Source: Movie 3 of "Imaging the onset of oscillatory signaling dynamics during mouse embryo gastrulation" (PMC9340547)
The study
The authors adapt a commercial light-sheet microscope to culture and film mouse embryos from gastrulation to early organ formation, and use it to study the activity of the segmentation clock gene Lfng and the role of Notch signalling.

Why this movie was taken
It demonstrates a holder (SPIM-for-4) that carries up to four embryos in separate capillaries and rotates each in turn into the imaging position. Four embryos carrying the LuVeLu reporter were filmed in one experiment from E7.5 for about 28 h; no drug treatment or mutation is mentioned. LuVeLu is a fluorescent Venus reporter driven by Lfng regulatory sequence, used as a dynamic Notch signalling reporter (cyan; brighter areas appear white). Layout: 2 x 2 panels, one embryo each, as maximum intensity projections in posterior view. Proximal is probably up, but this is not labelled. Clock in h:min, 00:00 to 28:20; about 10 min per distinct frame (inferred; many file frames are repeats). Scale bar 200 µm.

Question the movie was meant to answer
Can four embryos be cultured and filmed in the same experiment, and how do the shape of each embryo and the brightness and distribution of its reporter signal behave over time?

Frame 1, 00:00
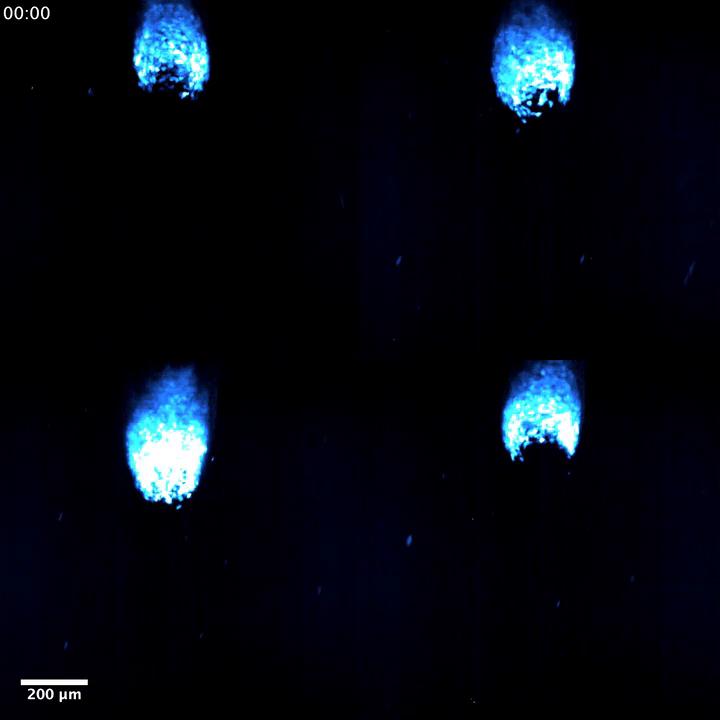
Each panel holds a gastrulating mouse embryo. At E7.5, epiblast cells on the posterior side pass through the primitive streak and emerge as mesoderm, part of which becomes presomitic mesoderm, the source of the somites. Lfng encodes a glycosyltransferase that modifies Notch receptors. In older presomitic mesoderm, Notch drives Lfng transcription and Lfng feeds back on Notch, contributing to a roughly two-hour oscillation that paces segmentation. LuVeLu encodes a short-lived Venus, so its brightness can fall as well as rise with Lfng promoter activity. The experiment asks whether four embryos can keep developing side by side, and whether their reporter domains change in comparable ways.

At the start, all four embryos already express LuVeLu across a broad posterior domain about 240–260 µm wide, probably the streak and nascent mesoderm. Individual bright cells stand beside dimmer ones, and no segmental stripes are visible. Expression is strongest distally and fades proximally. Three embryos have a distal patch of low or absent reporter, clearest in the lower-right one, where bright flanks border a dark arch; this may be the node or midline region, which lies at the anterior end of the streak. The lower-left embryo is brightest and lacks an obvious gap, though saturation hides differences among its cells. The embryos therefore probably differ in stage or orientation, which one frame cannot separate.

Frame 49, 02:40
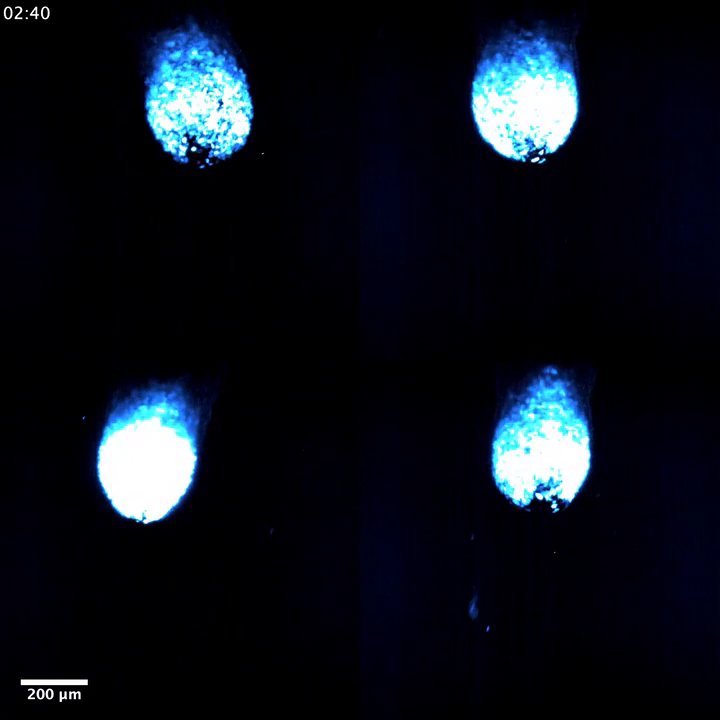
All four embryos raise Lfng promoter activity while they enlarge the expressing tissue, so this is the rising side of a slow, domain-wide increase rather than a clock cycle. The domains grow from about 240–260 to 310–335 µm wide over 2 h 40 min, and their distal edges round out. Continued ingression and lateral spreading of mesoderm, along with cell division, probably drive the growth, although cells newly switching on the promoter or a slight turn of the embryo could also widen the projected domain.

LuVeLu brightens earliest in the lower-left embryo, then in the upper-right one, spreading from the distal region while the proximal part stays weak. The lower-right and upper-left embryos lag; the upper-left one brightens too but remains a mosaic of bright and dim neighbours. The climb is sustained for longer than one typical two-hour period, although saturation could hide smaller changes in the brightest embryo. Its driver is not shown here. In the same study's DAPT-treated embryo, where Notch cleavage is blocked, LuVeLu still climbs to a peak, so Notch input alone may not explain it.

The lower-right dark arch shrinks to a small distal notch dotted with bright cells, as expressing cells move in or non-expressing cells turn on. Small gaps persist in both upper embryos, consistent with a node or midline region that stays low.

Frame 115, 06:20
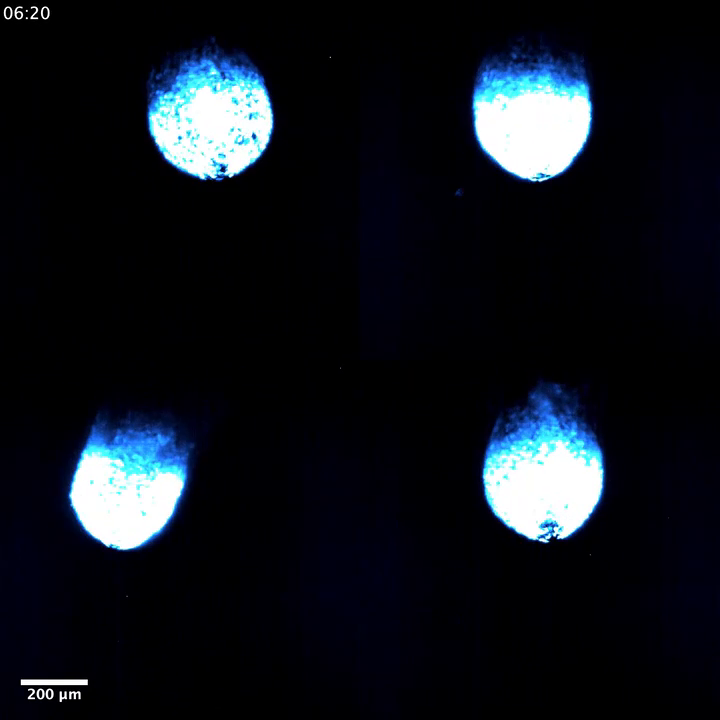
Lfng activity reaches its peak in the lower-left embryo while it is still climbing in the other three, so the embryos pass through the same rise out of step. Domains widen from about 310–335 to 370–390 µm, consistent with continued ingression, spreading and division. In the upper-right embryo, the graded proximal edge becomes a nearly straight border between strong distal and weak proximal LuVeLu. Cells at this border probably differ in mesoderm fate or in how recently they left the streak.

The lower-left embryo is the first to decline: its midline cells dim near the proximal border from about 05:40, and dimmer cells then appear farther distally by 06:20, while both flanks stay bright. All panels and their empty backgrounds also darken slightly between 04:30 and 05:00, an imaging change that briefly dulls every embryo. The other three resume brightening after it and the lower-left one does not, so its decline is real. Streak and newly emerged midline cells may be lowering Lfng transcription as flanking mesoderm retains it; thinning of the tissue could add to this.

Meanwhile, the upper-left embryo brightens centrally, and the lower-right one fills in by 06:20 after remaining mosaic. Distal low-reporter pockets narrow but persist most clearly in the lower-right embryo.

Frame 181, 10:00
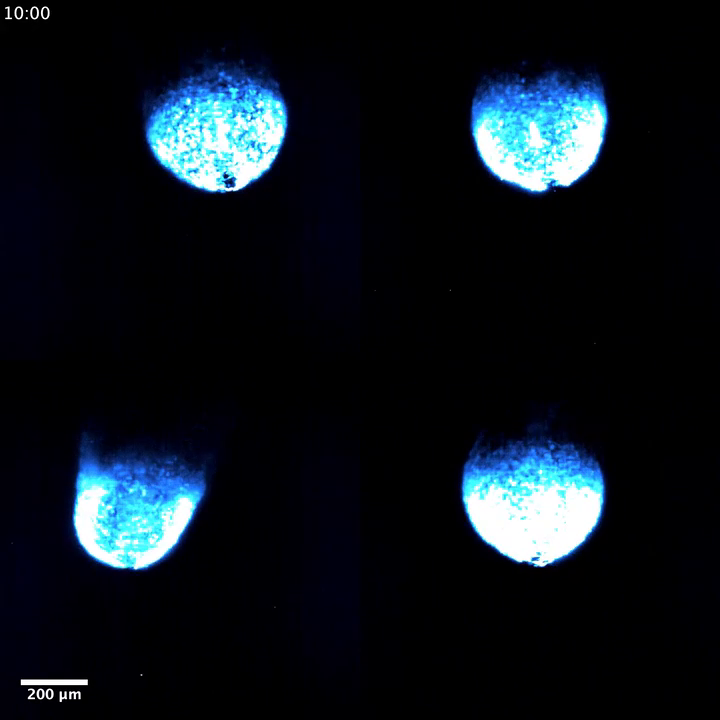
The embryos run through a similar peak and decline of Lfng activity, starting at different times, so each is going through one broad pulse of expression. The midline loses it first. In the lower-left embryo, the dimming seen at 06:20 spreads distally by about 07:30, leaving a horseshoe of bright flanks and distal tissue that lasts to 10:00. The upper-right embryo peaks around 07:20, dims from about 08:50 and has a similar horseshoe by 10:00, with a small bright midline island. The lower-right embryo stays near its peak until about 09:00 and begins to dim at 09:20–10:00, proximally first. The upper-left embryo peaks near 07:20 and then dims as a broad mosaic, without clear flanks.

The lower-left midline stays low for over two hours, which argues against a single clock trough. More likely, cells in and just leaving the streak lower Lfng transcription while mesoderm on either side keeps it longer; the different starts would then reflect differences in stage. The same study's RBPjk-null embryo, which lacks the transcription factor Notch acts through, shows the same midline-first decline, so a drop in Notch input is unlikely to be the whole cause. Edge-on tissue may exaggerate the flanks.

All domains widen further, to about 410–440 µm, so growth continues as the reporter falls. The distal low-reporter pocket is now clearest in the upper-left embryo.

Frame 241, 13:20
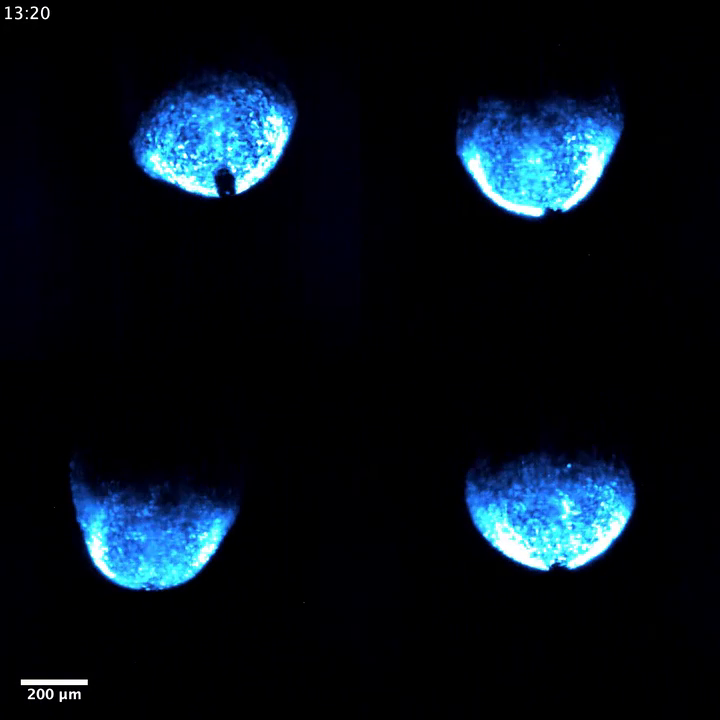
The broad pulse of Lfng activity ends in all four embryos, and a weaker, faster rise and fall appears within the central and distal mesoderm. The lower-right embryo catches up fastest: its saturated centre drops sharply between about 10:30 and 11:10, then bright flanks stand out. The upper-left embryo also resolves from a mosaic into two flanks. The staggered declines argue against bleaching alone.

The upper-right embryo's central tissue then rebrightens modestly around 11:45 and dims near 13:00, while the lower-right one does the opposite, dimming near 11:50 and recovering by 13:00. A change in illumination would move both the same way, so these are probably the first turns of the segmentation clock in presomitic mesoderm. The lower-left embryo brightens around 11:30, and then its distal arc dims by 12:50–13:20, though it still joins the two flanks; this dip probably combines a clock trough with the continuing decline.

The bright flanks are probably paraxial mesoderm seen partly edge-on; no segmental stripes are visible. In the upper-left embryo, the reporter-free distal pocket lengthens along the midline to roughly 80 µm, consistent with a growing node or axial-midline region. Domains widen to about 510 µm, so growth continues.

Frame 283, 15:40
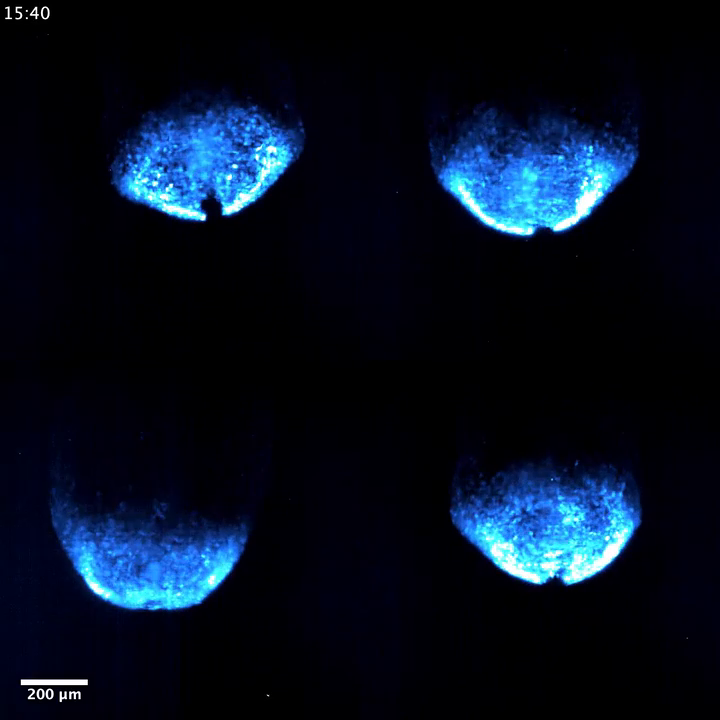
The Lfng-expressing mesoderm now cycles visibly while the tissue broadens. In the upper-right embryo, the centre and distal tissue brighten around 14:00 and dim by about 15:20; the lower-right embryo dims near 14:10 and brightens near 15:20, so the two are in opposite phases. The upper-left embryo brightens around 14:30 and the lower-left distal tissue around 14:00. Peaks recur a little over two hours apart, as expected of the segmentation clock, and the embryos keep their own phases.

All four domains widen from about 510 to 580–630 µm while their proximal–distal extent changes little, so the distal contours flatten. Lateral spreading of newly formed mesoderm probably contributes, though embryo bending or a turn could also foreshorten the domain.

Beneath the cycling, Lfng activity retreats distally in the lower-left embryo. Its proximal cells fade gradually, leaving scattered expressing cells beyond the border, and its flanks lose much of their saturation, with a continuous distal arc still joining them. A diffuse midline spot becomes visible in it from about 15:20. A diffuse midline column, probably the streak, stands out between dimmer zones in both upper embryos.

The upper-left low-reporter pocket now opens at the distal edge, and both right-hand embryos keep distal notches, consistent with a node or midline region. No segmental stripes are visible.

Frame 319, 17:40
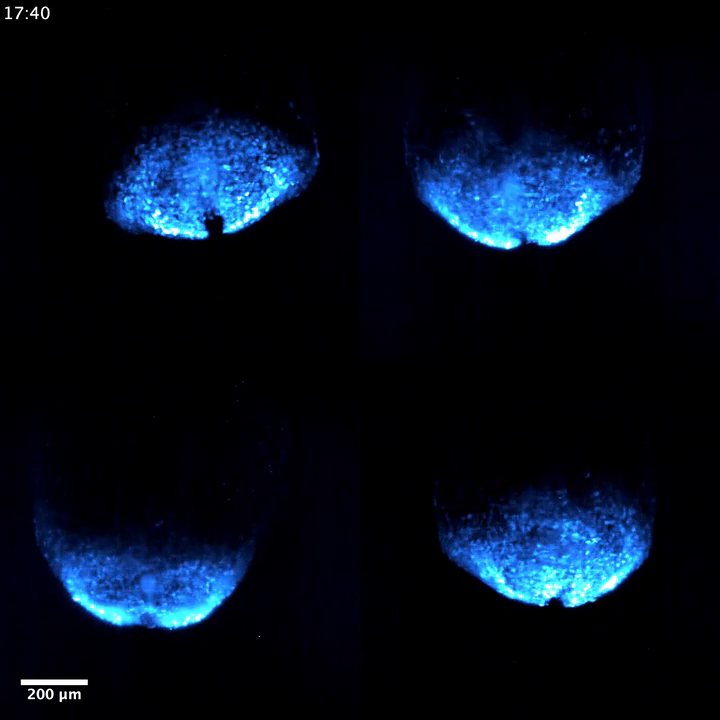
The clock continues to turn in each embryo as Lfng activity narrows distally. The upper-right embryo dims near 15:30, brightens around 16:40 and dims again by 17:40; the lower-right one passes through the opposite sequence, dim near 16:40 and recovering by 17:40. The upper-left embryo brightens around 17:00. In the upper-right and lower-right embryos the distal mesoderm peaks about 20 minutes after the tissue proximal to it. That delay suggests waves running from the posterior, streak end toward the anterior end of the presomitic mesoderm near the node.

In the lower-left embryo, the proximal border keeps retreating while the distal arc, dim at about 17:00, brightens from 17:10 into two crescents flanking a midline notch. This rise follows earlier ones near 14:00 and 15:50, so it is probably another clock cycle rather than a one-off recovery; tissue curving edge-on may sharpen the arc. The notch resembles those in the other embryos and probably marks the node or midline region. Its diffuse midline spot, about 50 µm across, also becomes more distinct, perhaps deeper streak cells.

The other three embryos gradually lose saturated flank expression, and one proximal flank of the lower-right embryo thins to scattered expressing cells, so mesoderm there probably lowers Lfng as it spreads. All four domains widen to roughly 630–690 µm. No segmental stripes are visible.

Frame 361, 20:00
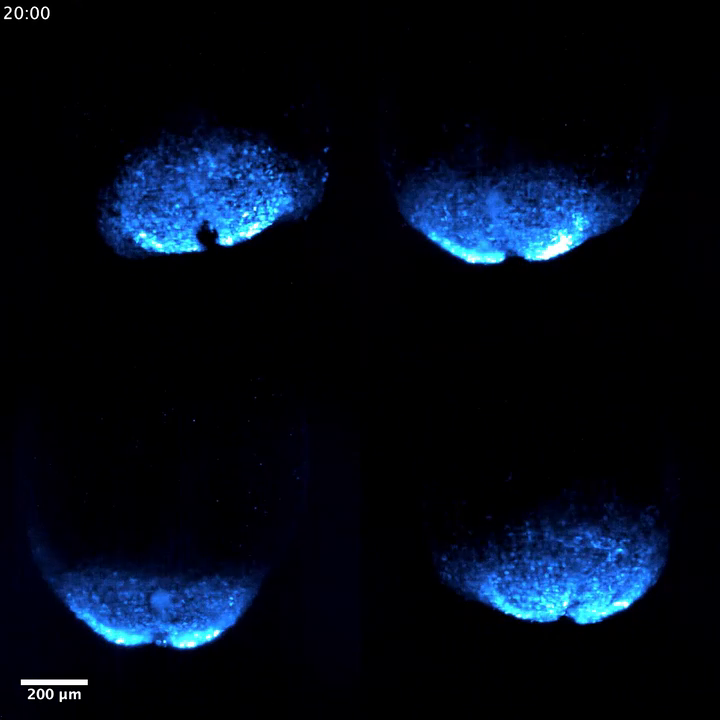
Lfng activity keeps withdrawing from the proximal mesoderm while the distal mesoderm continues to cycle. In the lower-left embryo, the proximal border retreats while the distal tip extends, shortening the expressing domain from roughly 310 to 245 µm even as the faint embryo outline broadens. Shrinking LuVeLu territory therefore does not mean growth has stopped: proximal cells are probably lowering Lfng as they leave the streak region, though bending could foreshorten the domain. The upper-right embryo follows, losing its scattered proximal expressing cells. The expressing domains themselves now stop widening, at about 630–690 µm.

The lower-left crescents do not stay constant: they are bright near 18:00, dim by about 19:30 and begin to recover by 20:00. The lower-right embryo dims near 19:00 and brightens by 20:00, and the upper-right one brightens around 18:50 and dims by about 19:50. These intervals fit the two-hour rhythm already under way.

The lower-left midline spot persists, and the upper-right midline column condenses into a similar one; both may be a shortening streak seen nearly end-on.

Averaged over these cycles, distal flanks dim in the upper-left and lower-right embryos, whereas the upper-right retains one strong flank. Low-reporter pockets or notches remain at all four distal midlines, consistent with the node or midline region. No segmental stripes are visible.

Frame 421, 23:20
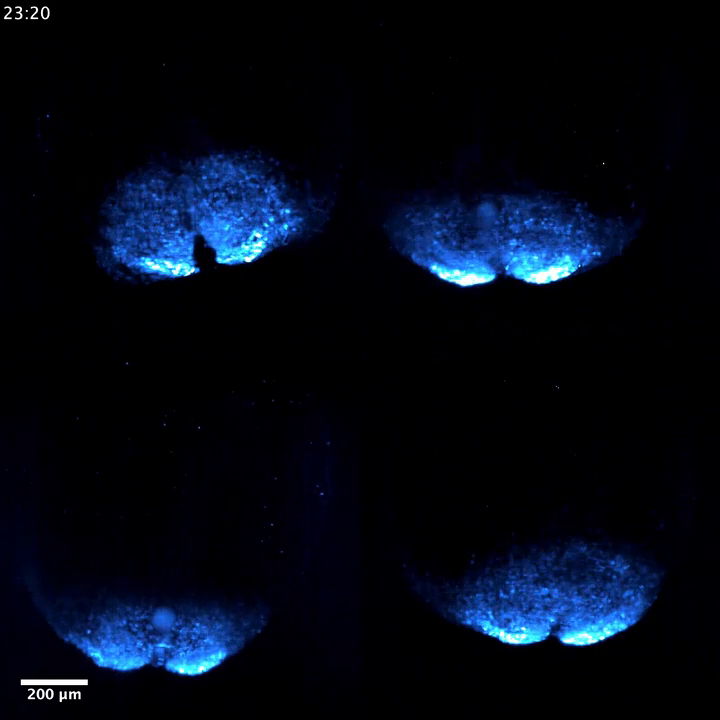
The Lfng-expressing mesoderm is resolving into paired territories beside the distal midline, which brighten and dim as they form. In the upper-right embryo, the long bright flanks contract gradually into two compact lobes, while lateral and proximal cells dim; the weaker lobe peaks near 21:00, dips around 22:00 and is bright again by 23:20. The lower-left crescents also peak near 21:00 and then fall unevenly. The lower-right embryo keeps strong LuVeLu mainly beside its notch. Because distal tissue beside the node lies at the anterior end of the streak, these lobes are probably the more anterior presomitic mesoderm, where clock waves arrive and Lfng is strongest, rather than its posterior end. Distal views in the same study's other LuVeLu movies show bright bands in this position, on either side of a reporter-free midline. Tissue folding beside the midline could also stack the signal.

In the upper-left embryo, the low-reporter pocket lengthens to about 105 µm and a dim furrow extends proximally, consistent with a growing node or axial midline. Small bright structures appear at the lower-left midline, between the crescents.

The diffuse midline body becomes rounder and more distinct in the lower-left embryo, about 70 µm across, and later in the upper-right. Its compact outline fits an end-on streak less well; a deeper structure such as the allantois base is possible, but its identity is unresolved. No segmental stripes are visible.

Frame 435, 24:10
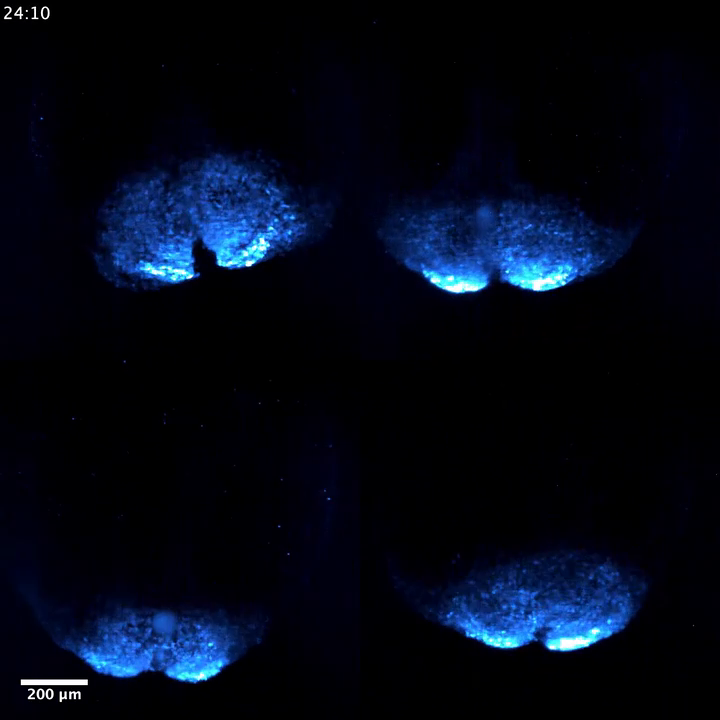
The two lobes beside the lower-right embryo's distal notch change Lfng activity in opposite directions. One becomes more saturated and compact from about 23:20, while the other dims steadily over the same 50 minutes; its proximal cells also dim gradually. Mesoderm leaving the streak region is probably lowering Lfng. The left–right difference could mean that the two sides are at different clock phases, but a slight turn that stacks more tissue in one lobe and less in the other is equally plausible, since the whole domain also shifts a little.

The other three embryos keep their patterns. The upper-right keeps its paired lobes, slightly dimmer; the upper-left keeps its low-reporter midline pocket; the lower-left crescents dim a little further; and the midline bodies persist. The small bright midline structures in the lower-left embryo fade, so they were not a stable new expression domain. The interval is shorter than half a typical clock cycle, so it can show only part of a rise or fall.

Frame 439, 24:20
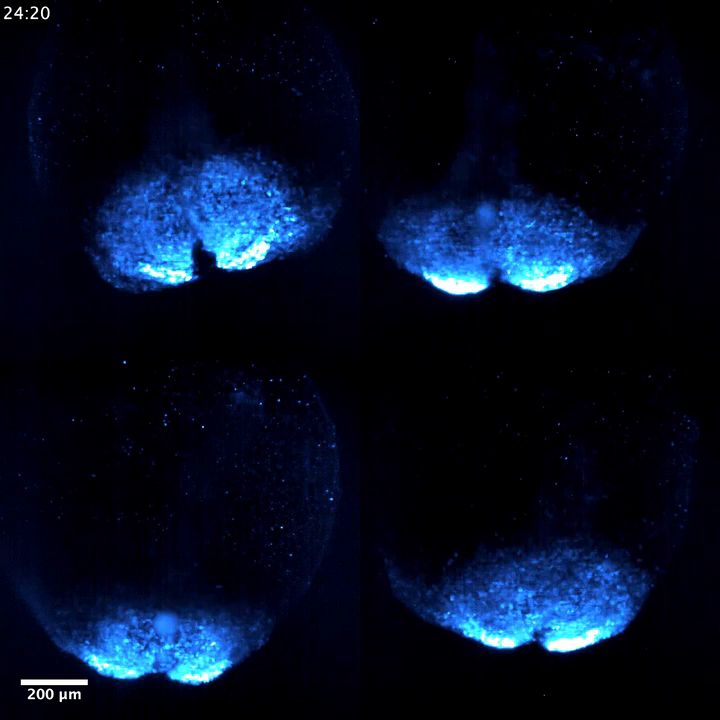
The four embryos probably do not change Lfng activity here. All of them brighten together within one 10-minute step, along with their faint outlines and scattered specks outside the expressing mesoderm, which points to a change in illumination or display scaling. Embryos that have been out of step for hours would be unlikely to raise Notch-driven transcription simultaneously, and Venus would need time to be made and mature. The paired distal lobes, midline bodies and low-reporter notches keep their places and relative strengths, so the slight apparent spread of the domains at their proximal and lateral edges is not evidence of growth or new expression.

The added brightness shows how restricted the LuVeLu mesoderm is: it occupies only the distal part of rounded contours roughly 900–1000 µm wide, probably including yolk sac. A faint midline column proximal to the domain, clearest in the upper embryos, may be the allantois. Absolute brightness cannot be compared across this step.

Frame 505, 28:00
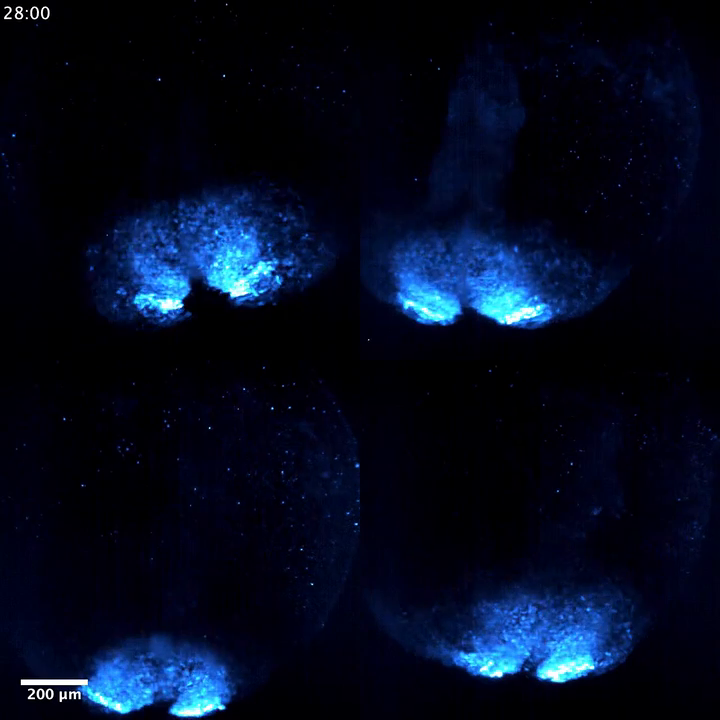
Lfng activity keeps narrowing onto the paired presomitic mesoderm beside the midline, and the clock still turns behind it. In the upper-right embryo, central tissue dims near 26:00 and brightens around 27:00; the lower-right one is again opposite, bright near 26:00 and dim near 27:20. Lateral cells dim gradually: the upper-right embryo's labelled territory shrinks from about 790 to 630 µm wide, and its brighter part from about 605 to 480 µm, leaving faint lateral wings, and the upper-left embryo's edges thin to scattered expressing cells. The tissue is therefore still there, so its cells are probably lowering Lfng as they leave the presomitic state, though some may also converge toward the midline. A global dimming is unlikely, because a proximal column brightens in the upper-right embryo meanwhile.

That column, now about 200 µm wide and about 500 µm long, is probably the allantois, seen through weak reporter or autofluorescence. The midline bodies lose definition in both embryos that had them, so their identity remains unresolved.

The upper-left pocket opens into a notch up to about 130 µm across, and the upper-right lobes tilt into a V, suggesting that the posterior axis is folding. From about 27:00, a narrow oblique bright band crosses one upper-right lobe, with dimmer tissue distal to it. It could be a Lfng stripe in anterior presomitic mesoderm, but this view cannot show whether a somite boundary lies there. The lower-left domain reaches its panel edge, so its distal extent is uncertain.

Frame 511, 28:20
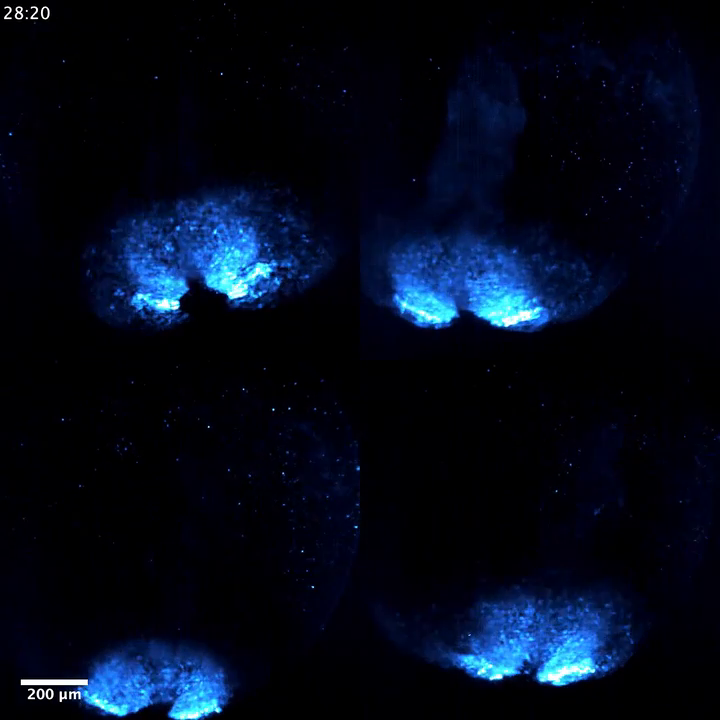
The four embryos hold their Lfng pattern over these last 20 minutes. The strongest LuVeLu stays in paired lobes beside each distal notch, probably the more anterior presomitic mesoderm, with weaker cells proximally and laterally. Twenty minutes is only a fraction of a clock cycle, so this stability is expected even in cycling tissue.

The upper-right probable allantois dims at 28:10 and recovers by 28:20 while the lobes barely change. That is too quick for tissue growth or reporter turnover, and the empty background of that panel steps down and up with it, so it is imaging variation.

All four embryos sustained growth for much of the 28 hours and reporter expression throughout, and converged, at different times, on a similar paired pattern. Each passed through one broad pulse of Lfng activity, after which weaker rises and falls recurred every two and a quarter to two and a half hours, clearest in the two right-hand embryos. This supports a shared, stage-linked pulse followed by the start of the segmentation clock. Apart from the narrow band in the upper-right embryo, no segmental stripes are clear, so the movie does not show whether somites have formed.

